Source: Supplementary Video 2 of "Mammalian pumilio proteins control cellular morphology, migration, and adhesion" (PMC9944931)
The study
The authors use T-REx-293 cells (a human HEK293-derived line) lacking both RNA-binding proteins PUM1 and PUM2, and compare them with wild-type cells and with knockout cells given back PUM1, PUM2 or a GFP control, to test what these proteins do in cell behaviour.

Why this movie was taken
It shows the untransfected PUM1/PUM2 double-knockout cells; companion movies show the wild-type, GFP-control and rescue lines. Single panel, label-free phase contrast (Biostation CT), with no fluorescent marker. Cells were plated at 325,000 per well of a 6-well plate 24 h before imaging, with no added matrix described. The supplement states 15-minute intervals over 72 h; the methods say every 10–15 min. The file has 432 frames, which fits 72 h at 10 min per frame, so the exact interval is unsure. No clock or scale bar is visible in the frames supplied.

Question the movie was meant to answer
How do cells lacking both PUM proteins move, behave on meeting other cells, and occupy the dish surface as the culture grows?

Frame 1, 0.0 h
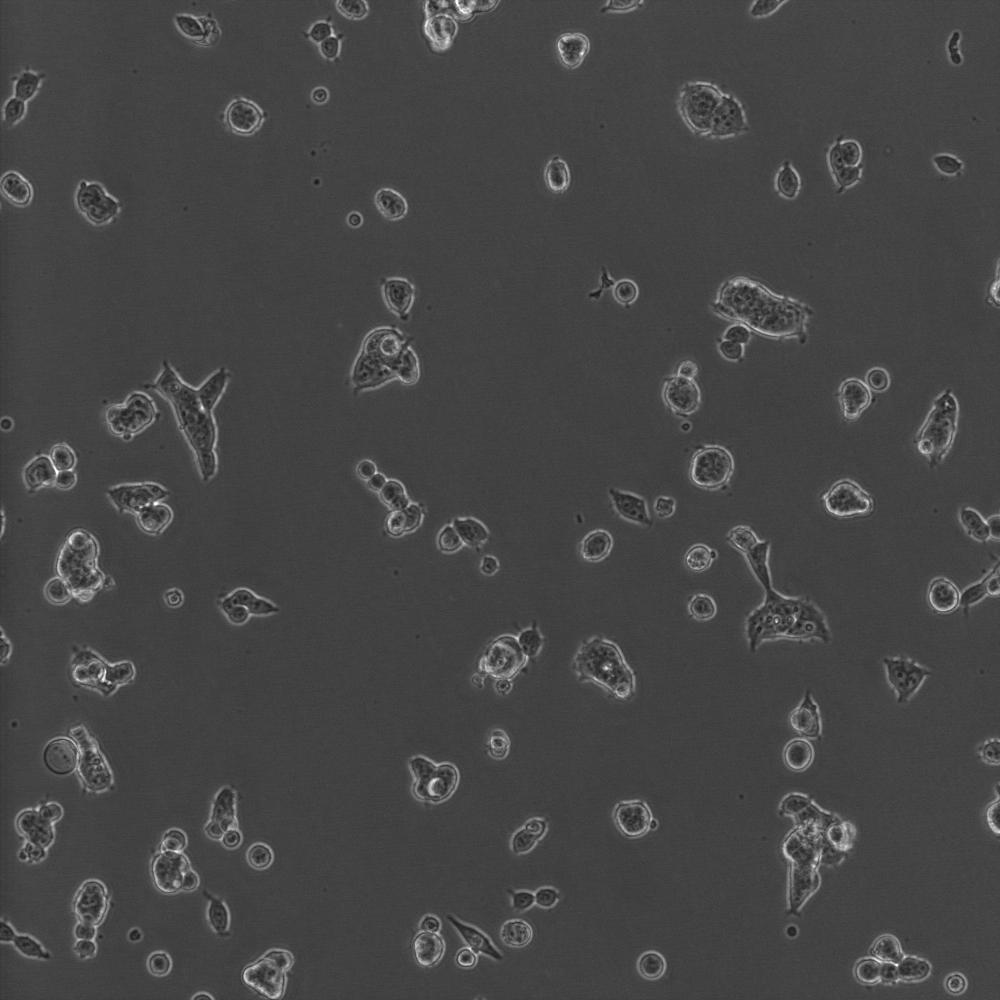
These are human kidney-derived 293 cells that lack PUM1 and PUM2, two proteins that normally bind UGUA-containing sites in the 3′ untranslated regions of many mRNAs and, largely by recruiting the CCR4-NOT deadenylase, promote their decay. Without both, target mRNAs should be over-expressed, possibly including ones that govern adhesion, the cytoskeleton and the cell cycle. Parental 293 cells typically attach rather weakly through integrins, crawl using actin-driven protrusions, bind neighbours through cadherins and divide into islands that merge into a sheet. The movie tests how much of that programme works without PUMs, though only comparison with the wild-type and rescue lines can assign a defect to their loss.

About a day after plating, the culture is sparse, with single cells, pairs and small clusters separated by bare surface. Attachment is uneven: some cells are flattened, with spindle or angular shapes and pointed processes, while many remain rounded with bright phase halos, meaning they are thick and little spread. Rounding could reflect weak adhesion, mitosis or poor health, and one frame cannot separate these. Several clusters are compact, with cells piled against each other, so cell–cell cohesion probably already competes with spreading. Whether they formed by division, by collision or from clumps at plating is still unknown.

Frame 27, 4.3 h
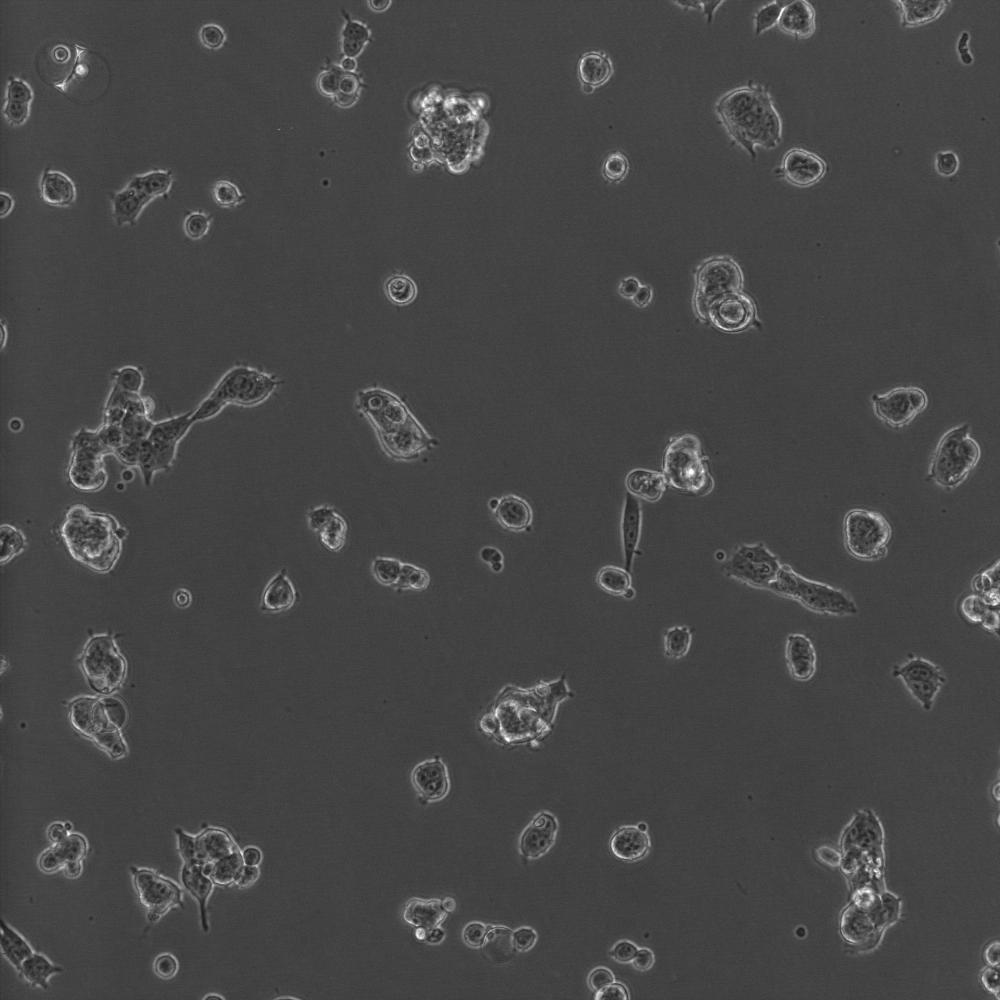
Collision followed by adhesion is now visibly building clusters, which partly answers the earlier question of how they form. Near the centre, a flattened cell or small group moves toward a compact cluster, touches it by about 1.5 h, and is drawn in. The joint mass rounds up by 2.8 h, then re-extends pointed protrusions. On the left, the branched group joins its neighbours by about 2.2 h and stays linked to an outlying group by a stretched bridge. Cell–cell adhesion, probably cadherin-based, therefore works without PUM1 and PUM2, and actomyosin tension probably compacts the merged clusters.

Single cells and groups also reshape within an hour: one spread group loses its long process within 0.7 h, then elongates into a narrow strand. Traction and retraction are active, yet most of the dish stays bare because cells gather rather than spread.

Large, thin-walled balloons are also present. One stays against the same lower-left cell group from 0 h to at least 3.3 h, while others appear and vanish from place to place, as loose remnants would. They are probably swollen dying cells or their debris; no rupture is seen.

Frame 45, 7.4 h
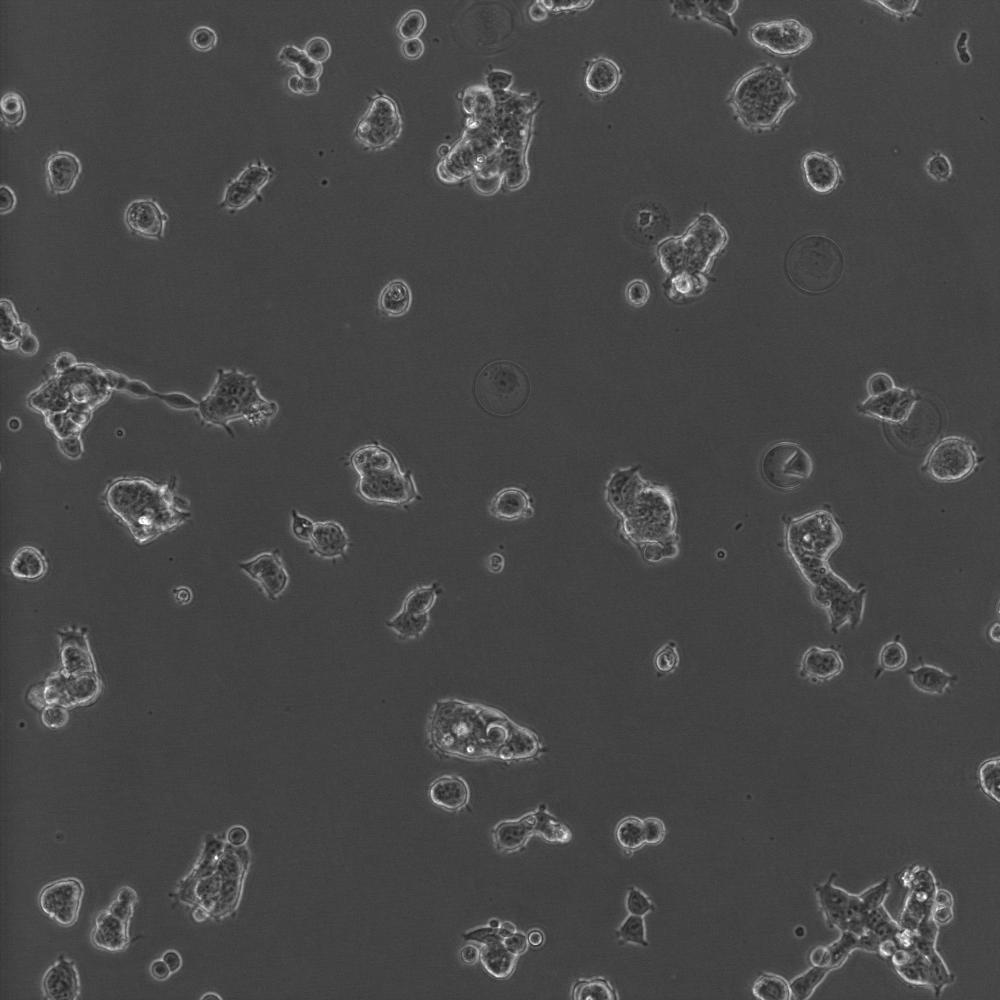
Clusters now grow by merger and then loosen and spread, so the cells adhere to the dish as well as to each other. In the central group, the spindle cell shortens by 4.8 h and stays beside the mass, then by 6.3–7.4 h is a flattened, ruffled margin of it. The blebbed upper ball pushes out lobes at about 5.3 h and broadens. Near the lower right, a compact column joins neighbours at around 6 h and becomes a branched network. Rac/Arp2/3-type protrusion probably drives the spreading, against actomyosin tension that keeps the masses thick.

The left group stays tethered to its outlier although the bridge thins to a beaded strand, so the link between them, junction or stretched cell body, holds under tension so far.

On the right, one spread, elongated unit narrows at its middle at 6.0 h and becomes two small cells, apart by 6.5 h. Without a lasting rounded stage, this could be two attached cells parting as easily as a division.

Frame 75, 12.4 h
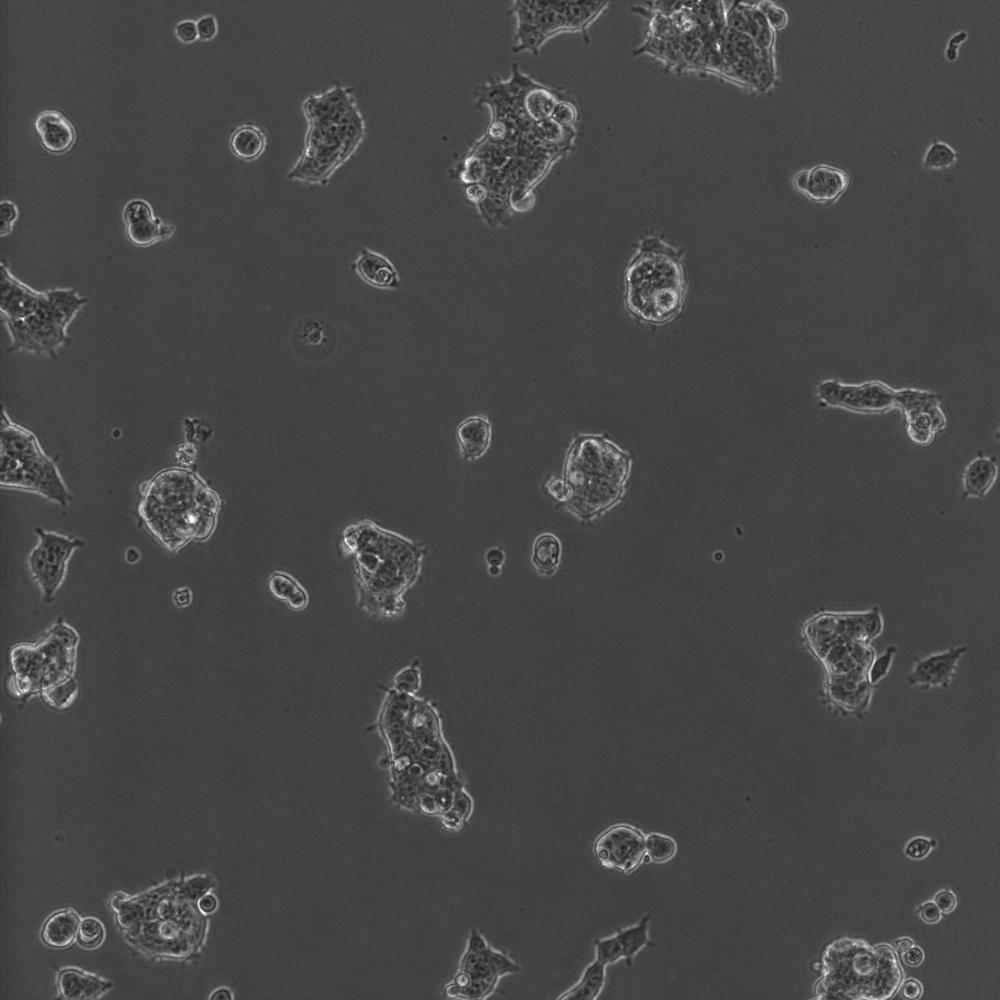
The cells keep gathering faster than they cover the dish, and cohesion between them now overrides an old attachment. On the left, the outlying group reaches toward the compact cluster below it while its tether thins. Between 10.7 and 11.2 h the tether gives way and the group docks on that cluster; by 12.4 h the two have become one rounded mass. Actomyosin contraction, along with growing cadherin contacts, probably rounds it up. The bridge was therefore finite in strength, though whether a junction or a stretched cell failed is unclear.

Nearby, one cluster absorbs a small cell group by 9.0 h and another by 12.4 h. The branched network at lower right contracts into a domed mass, so its spreading was reversible. In contrast, the large upper groups flatten and extend pointed margins, showing that substrate adhesion still works.

Bipolar division is clear at upper left: an isolated cell, round at 7.8 h, is two equal bodies at 8.2 h. The daughters then huddle so closely that they look like one cell from about 9 to 10 h, before showing two lobes again; a single outline therefore does not prove that cleavage failed. A lone spindle cell elsewhere rounds by 11.5 h and is two-lobed at 12.4 h, possibly dividing.

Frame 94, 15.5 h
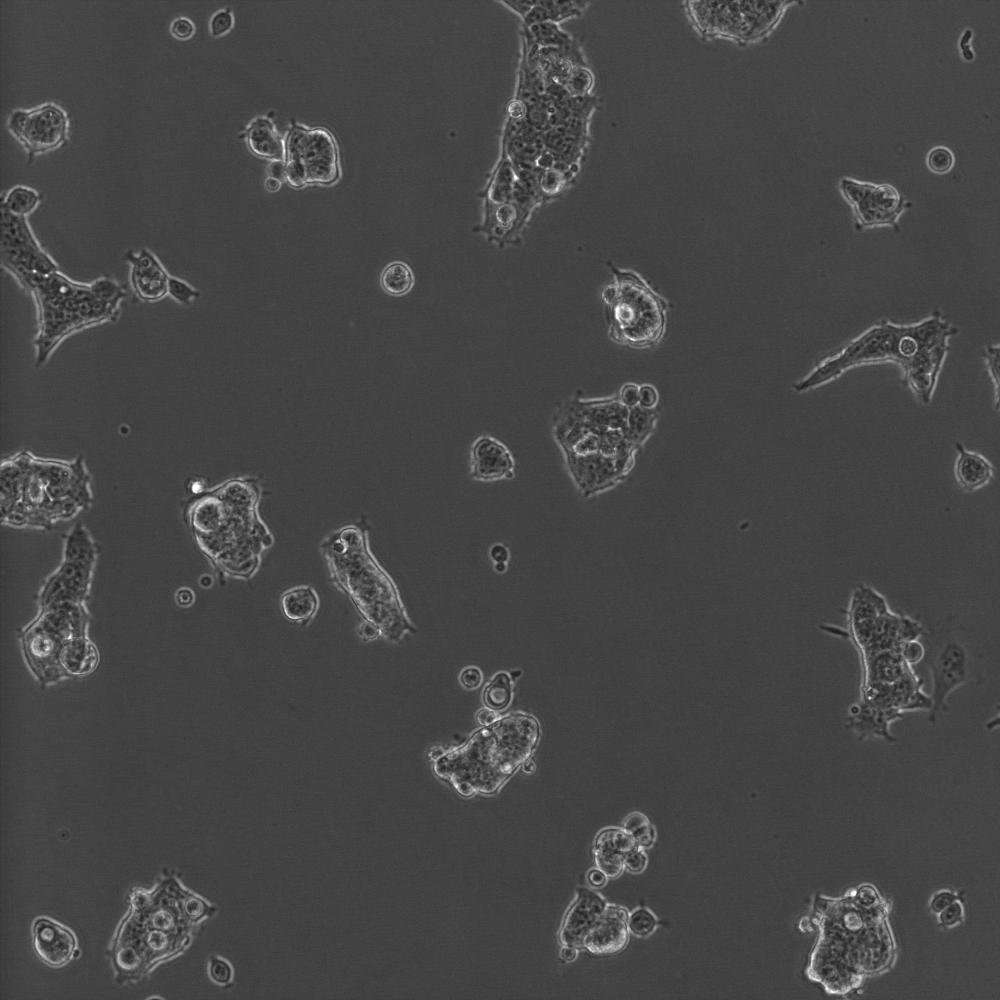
The double-knockout cells continue to merge, but contact no longer always ends in rounding. Near the top, two spread groups connect through a narrow neck by 12.9 h; the neck widens, and by 15.5 h they form one long, flattened sheet. On the left, a spindle-shaped group meets the cluster below by about 14 h and joins it as a column. Cadherin contacts probably link these cells while integrin-based traction keeps the margins extended.

Elsewhere contraction wins. The long lower-central group takes up a small rounded cell at its tip around 14 h, then shortens, turns and thickens. A flat upper-left sheet compacts and docks with its small neighbour by 15.5 h. Meanwhile the central-left group stretches into a strip. Clusters therefore still switch between spreading and compaction, probably as adhesion and actomyosin tension shift, and much surface stays bare.

The two-lobed single cell left of centre flattens, then rounds again without separating daughters, so its division remains unconfirmed.

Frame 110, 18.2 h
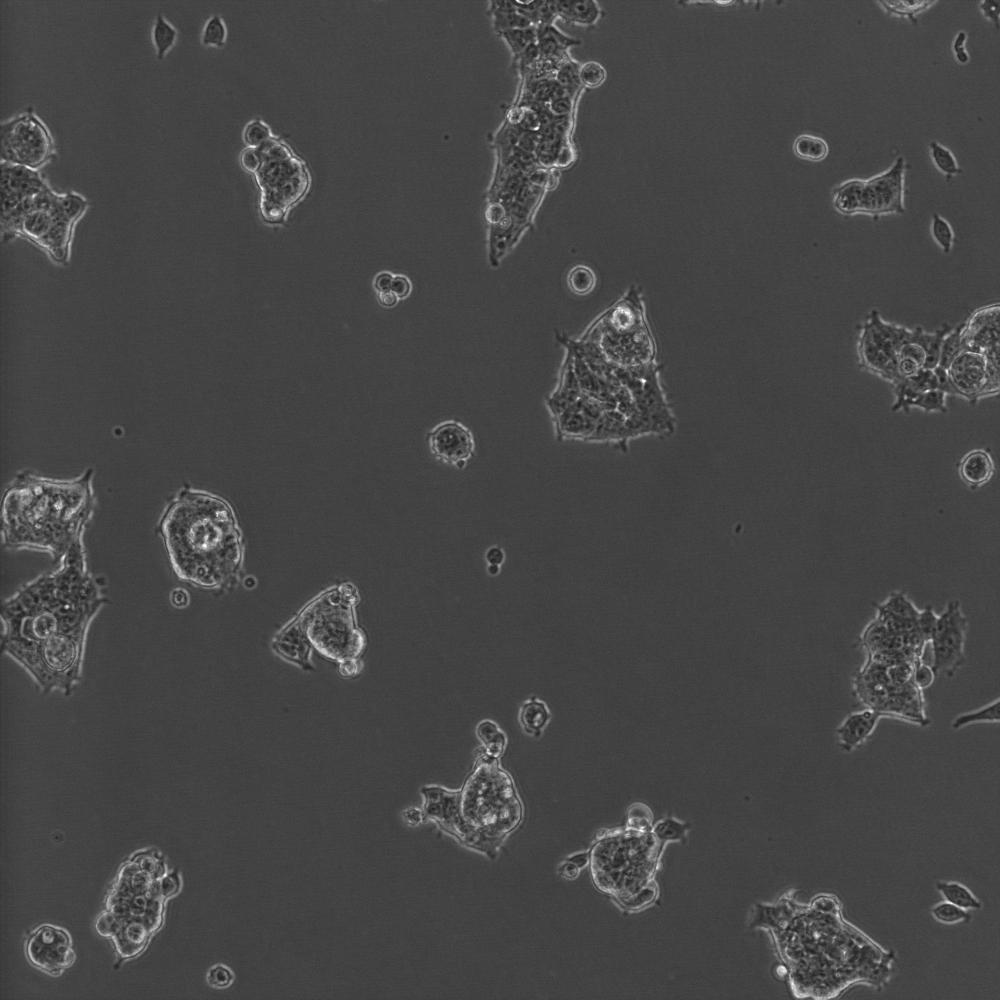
The double-knockout cells keep pooling into fewer, larger islands, and after contact different parts of an island can spread or stay compact. At the centre, a domed group and the flat group below it join by about 16.9 h. The lower cells then fan into a broad sheet while the upper part stays thick, so integrin-based traction probably wins locally over actomyosin tension. Left of centre, an elongated group shortens, a rounded neighbour docks by 16.9 h, and that cell flattens into a wedge against the still-domed mass. On the right, a group withdraws its long process before joining an incoming cluster by 17.4 h.

Proliferation is clearer too. An isolated round cell at upper right becomes a doublet by 16.0 h, and its probable daughters separate by 16.9 h and spread as spindles, so sisters need not stay attached. Left of the upper sheet, a long-rounded cell becomes three-lobed by 17.7 h: possibly tripolar division after delayed mitosis, although blebbing could look similar.

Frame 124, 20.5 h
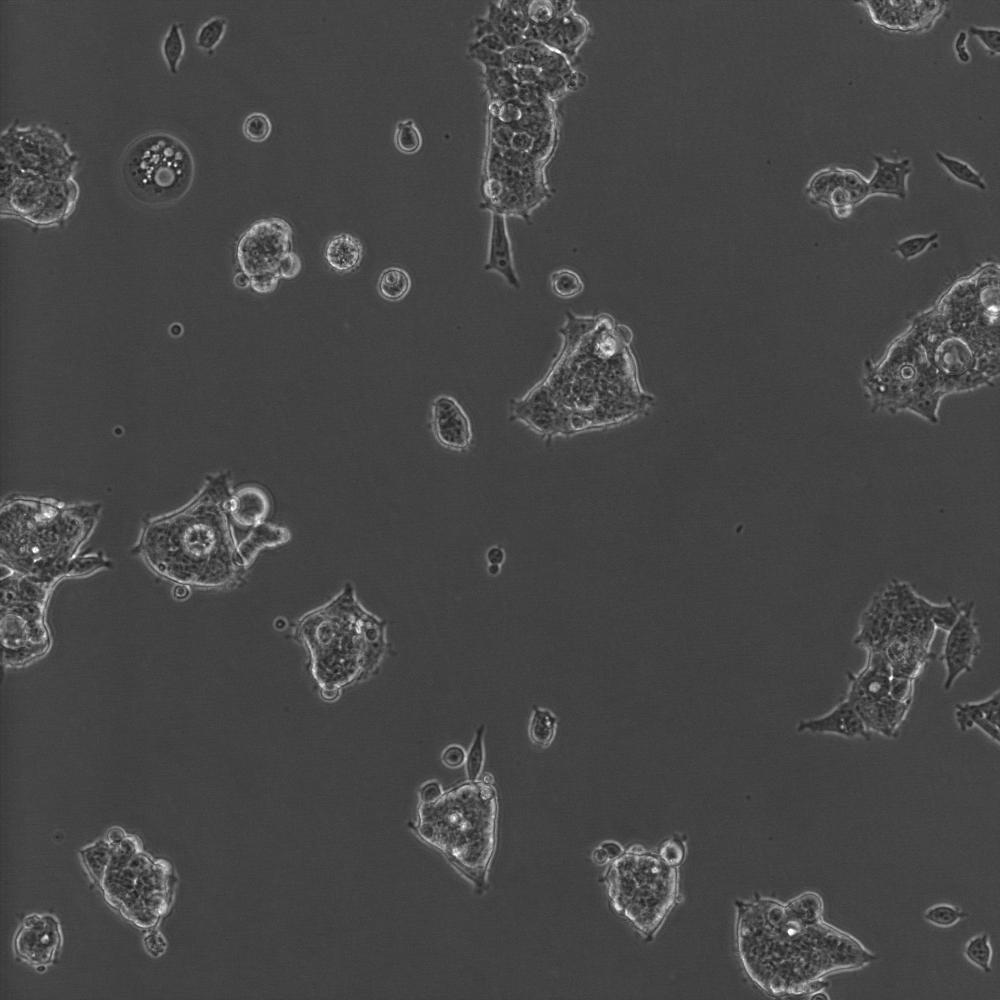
The double-knockout islands are integrating their newly joined parts, while individual cells still reach outward or stay apart. In the central island, the thick upper dome and flat lower fan merge by about 19 h into one triangular mass with smooth edges drawn between pointed corners. Actomyosin tension shared across cadherin contacts, held by integrin adhesions at the corners, probably produces this shape. The left-of-centre dome instead flattens and sharpens its margins.

The upper sheet sends a cell out from its lower tip: it spreads by 19.4 h, then stretches into a spindle joined by a narrow neck as the sheet behind becomes blunt. At upper left, a cluster leaves a rounded cell behind by 19.0 h and domes up. The probable sisters at upper right remain separate spindles.

The three lobes of the cell beside the upper sheet stay distinct until about 19 h, then draw together into one round body by 20.2 h. Three separate daughters therefore did not leave one another. Furrow regression, blebbing or daughters stacked together, as the 8.2 h pair did for a time, all remain possible. The balloons beside the left-of-centre island drifted in and are not its blebs.

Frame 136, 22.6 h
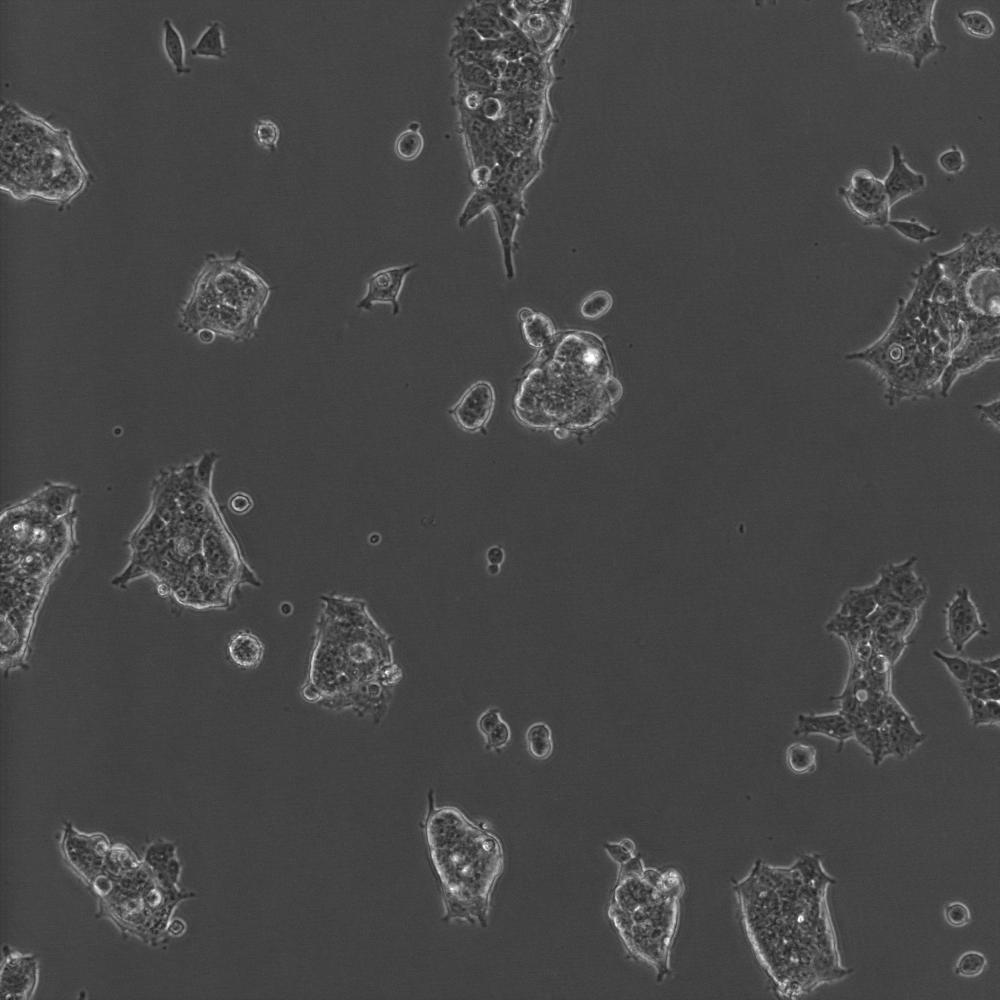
The double-knockout islands still change shape independently: several spread while the central one loses its hold. Its pointed corners withdraw by about 21.5 h, leaving an ovoid that then becomes a lobed dome. The integrin adhesions suggested at those corners were therefore short-lived, and actomyosin tension probably pulled the mass in as they released. A loose small cell group docks on it by 22.6 h. Islands also lose cells: the lower-central one lets go of two linked cells at 21.2 h.

In contrast, the left-of-centre island fans out, the upper-left dome flattens, and the lower-right island becomes a four-cornered sheet. The upper sheet tapers behind its spindle cell and sends out a second prong.

A bipolar division is clear. The cell shed earlier by the upper-left cluster shows a dark central band, probably its metaphase plate, at 21.0 h and cleaves into two equal daughters at 21.2 h. They huddle into one small, bright body by 22.0 h, stacked together or in poor health. The formerly three-lobed cell spreads within about an hour into one four-pointed cell, so it survived. Of the probable sisters at upper right, one touches the neighbouring group by 22.2 h while the other rounds up, more likely from weakened attachment than from mitosis so soon after birth.

